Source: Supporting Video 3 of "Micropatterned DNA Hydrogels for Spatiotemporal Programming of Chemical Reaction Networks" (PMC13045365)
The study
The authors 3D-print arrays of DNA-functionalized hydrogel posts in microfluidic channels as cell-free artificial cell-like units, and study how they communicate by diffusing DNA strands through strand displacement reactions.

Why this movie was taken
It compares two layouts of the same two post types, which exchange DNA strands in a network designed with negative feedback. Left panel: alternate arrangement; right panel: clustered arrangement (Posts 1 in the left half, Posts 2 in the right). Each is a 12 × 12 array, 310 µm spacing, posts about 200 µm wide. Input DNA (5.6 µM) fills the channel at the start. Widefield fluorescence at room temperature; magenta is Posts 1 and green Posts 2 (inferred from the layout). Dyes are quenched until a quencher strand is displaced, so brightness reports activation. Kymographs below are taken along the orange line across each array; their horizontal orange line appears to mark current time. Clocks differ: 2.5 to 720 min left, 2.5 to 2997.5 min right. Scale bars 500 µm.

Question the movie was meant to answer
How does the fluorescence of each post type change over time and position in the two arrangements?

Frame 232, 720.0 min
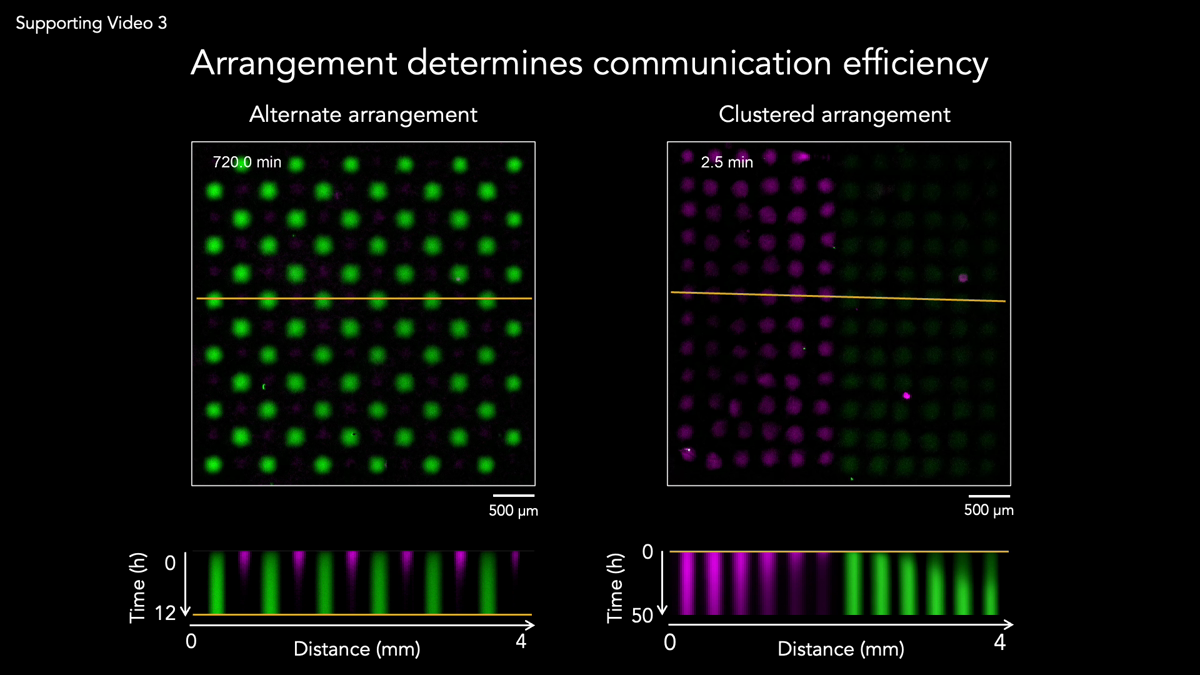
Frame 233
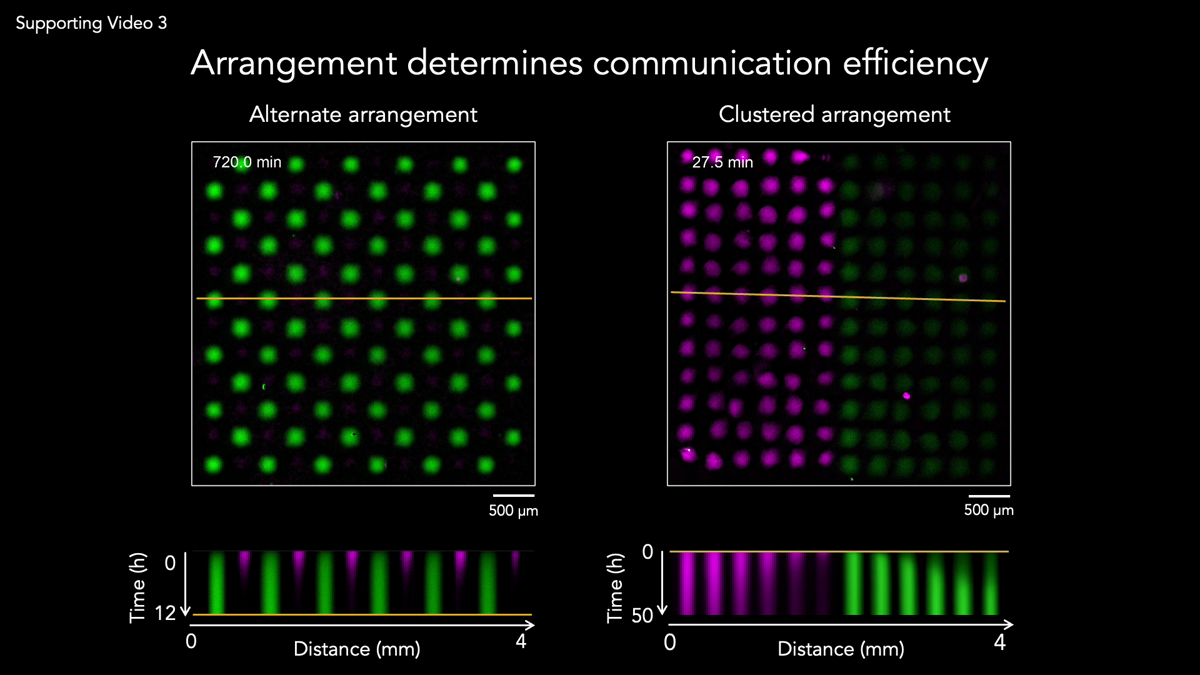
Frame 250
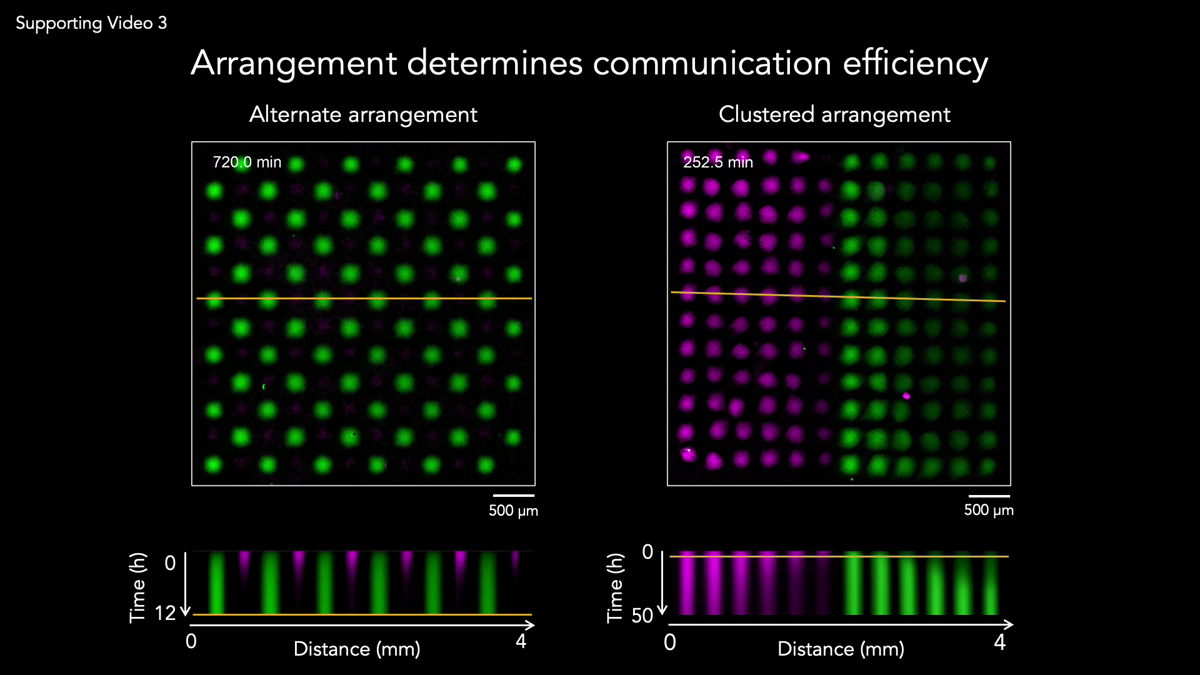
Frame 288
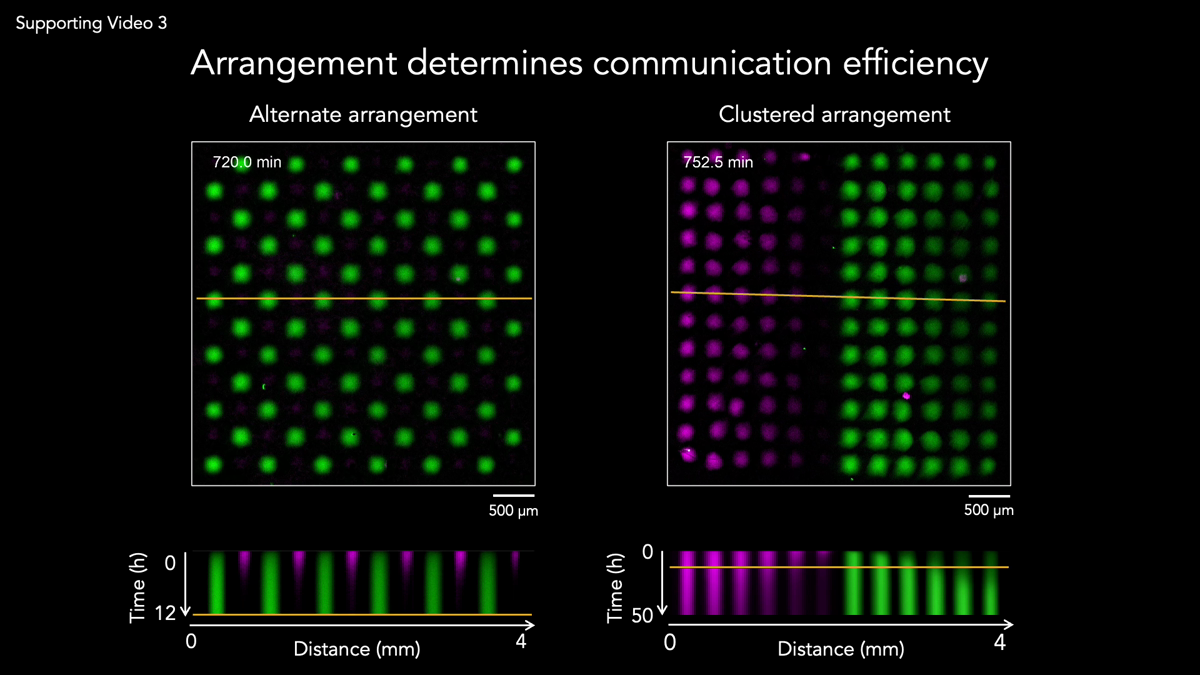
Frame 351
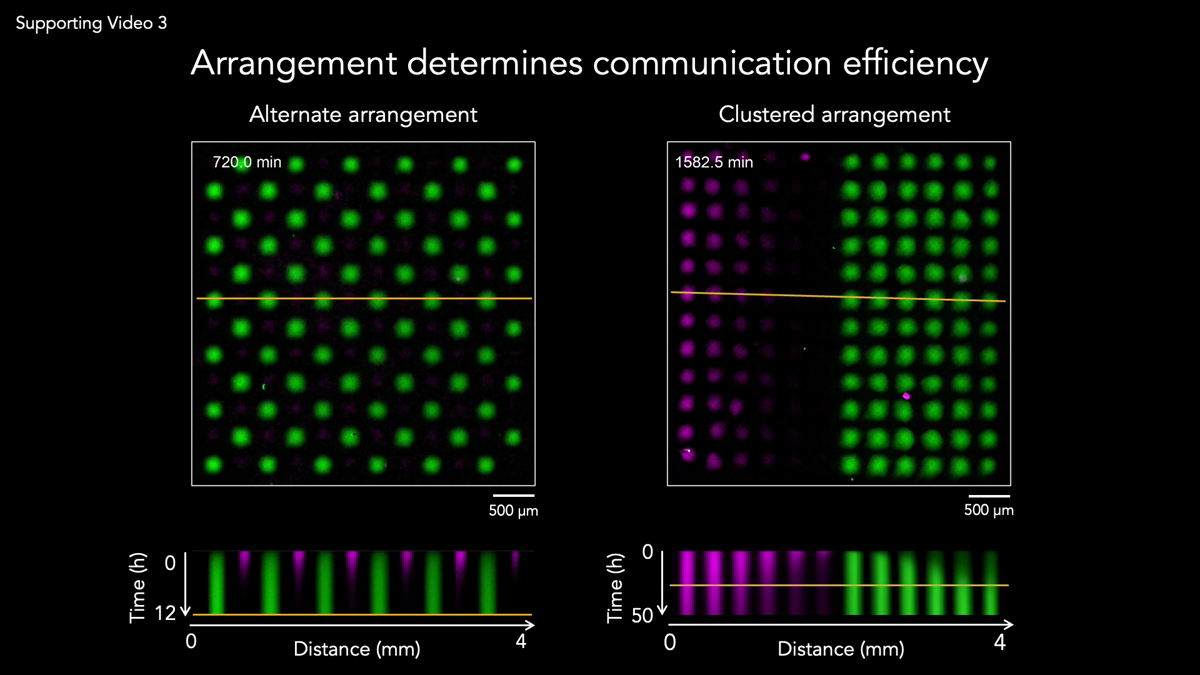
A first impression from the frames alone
Edge posts lead the ON front, but edge posts do not lead the OFF front. Seen: the outermost Posts 2 column, and many top- and bottom-row Posts 2, brighten ahead of interior posts. The outermost column reaches half its rise before the fifth column. Posts 1 shut down in strict column order, with the outermost column last. Inference: if activating strand simply bypassed the gels through the open channel, returning inhibitor should bypass too and dim the rear Posts 1 edge early. The mismatch suggests that edge Posts 2 are fed by something already in the outer channel (residual input acting weakly on Posts 2, or strand leaked during filling), or that inhibitor is lost or diluted before reaching the rear. The far-edge Posts 2 also look smaller, so a faster fill is a competing explanation. This sharpens the bypass idea in the notes and partly argues against it.

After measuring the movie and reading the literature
Array-edge gels switch on and off early
In one chip, gel posts in the top and bottom rows, which face open solution, both lit up and began to fade sooner than buried posts, as the paper's own model predicts, while the far-right column only got an early partial glow, perhaps from signal strand already in the solution, before the main wave reached it.

What cannot be tested comes first: this is one clustered chip, with no control lacking Posts 1 and none with a closed margin. Timing is seen; mechanism is inferred.

Posts 1 (left) release Activator that lights Posts 2 (right); Posts 2 release Inhibitor that darkens Posts 1. The first reader saw edge Posts 2 light early, saw no early darkening of edge Posts 1, and took this as evidence against strands bypassing the gels through the open channel.

Top- and bottom-row Posts 2 do light early: 8 of 8 end posts in columns 3-6 beat all four middle-row posts to half-rise, though not beside the interface. Post area does not explain it. The OFF claim fails for these rows: 11 of 12 end Posts 1 reach 70% of peak before all four middle posts of their column, which was the reader's own refutation test. Two cautions. End posts peak earlier, and the lead is early only: from 24 to 45 h just 2 of 12 fall faster, and inner-column end posts finish brighter.

The rear column is last in 12 of 12 rows, but bypass does not forbid that. My version of the paper's closed-channel model gives end rows leading both ways. The published simulation shows it too, and the authors excluded end rows because of the surrounding solution.

The far-right Posts 2 column is separate. It has done more of its rise by 6 h than column 5 in 12/12 rows, is earlier to 30% in 12/12, to 50% in 10/12, to 70% in 4/12, and its steep step comes later. The half-rise lead weakens with display scaling (4/12 at gamma 2.2). So it does not lead the front.

Without free Activator at the start, the model never gave a column-6 lead (0 of 6 rows in 6 of 6 settings); with 0.7-1 uM it led at 30% in 5-6 of 6 rows in all 12 settings. Smaller posts are also needed to match the half-rise lead. Against the pool: it was tuned, Posts 1 timing still fits poorly, the amount is about 30% of all loaded Activator, the authors took care to prevent leak, and the alternate chip gives no support. A local residue in the right margin works as well at 30%. Ten minutes of mixing does not give the middle-row lead; thirty overshoots.

Videos 1 and 2 cannot repeat the test; Video 1 fits margin feeding by eye, Video 2 is inconclusive.

Verdict: a mostly acknowledged edge effect. The ON/OFF mismatch is not real for the end rows. What remains is an undiscussed early partial glow of one column in one chip, possibly a loading or filling effect.

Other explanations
Smaller column-6 posts alone: about 10%. 0 of 6 rows lead at any level in 3 of 3 settings without a pool. As a helper they are needed to match the measured 50% lead.
Input acting weakly on Posts 2: about 10%. Two leak rates gave 0 of 6 rows leading at 30%; not tried together with smaller posts.
Inhibitor lost or diluted before the rear: about 5%. The closed model has the rear last without it.
Brief mixing after filling: about 20%, a variant of the pool. 10 min gives extra early rise in column 6 (0.27 vs 0.13) but NO middle-row 30% lead (40.2 vs 39.2 h); 30 min gives the lead but overshoots (0.65 and 0.43 by 6 h, measured 0.31 and 0.17).
Local right-side filling residue (2 uM Activator in the right margin only): 6 of 6 rows lead at 30%, so a local source cannot be told from a global one; it gives too little rise in column 4. About 15%.
Imaging or display scaling: about 15% for the 50% lead, less for the two-step shape. These overlap.

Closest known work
Nearest, opened: PMC13045365 (source). Same: end-row effect stated, and its closed-channel simulation shows it; S7b/S8 show margin solution favouring outer posts when strand starts in solution. Differs: one post type in S7-S8; column 6 of Posts 2 not analysed. Left as new: only the early, partial, two-step rise of column 6, in one chip.
PMC7260366, opened in part: probe hybridisation on large chips depends on uneven starting concentration, and microarray spatial bias on diffusion limits and depletion. Same general kind; differs in antibody probes and no signalling between spots.
PMC6658542 and PMC9523701: titles and openings only, not opened; imposed gradients in protocell arrays, and patterning inside single DNA cells; no array-edge timing seen there.

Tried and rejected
Post area as covariate; gamma 0.5 and 2.2; simulations of smaller posts, faster diffusion, Input leak, wider channel, right-margin Activator, tripled Activator binding, early mixing, and an 18-setting grid of pool, diffusion and size. Video 2 edge timing tried, inconclusive. In the first draft I said 10 min of mixing reproduces the column-6 lead; that was too strong and is corrected. The upper-left clock text overlies some top-row posts, so top-row values are weaker than bottom-row ones; bottom-row posts agree in direction. In the alternate panel, edge lag is confounded with smaller edge posts (area 236 vs about 290) and an approximate clock.

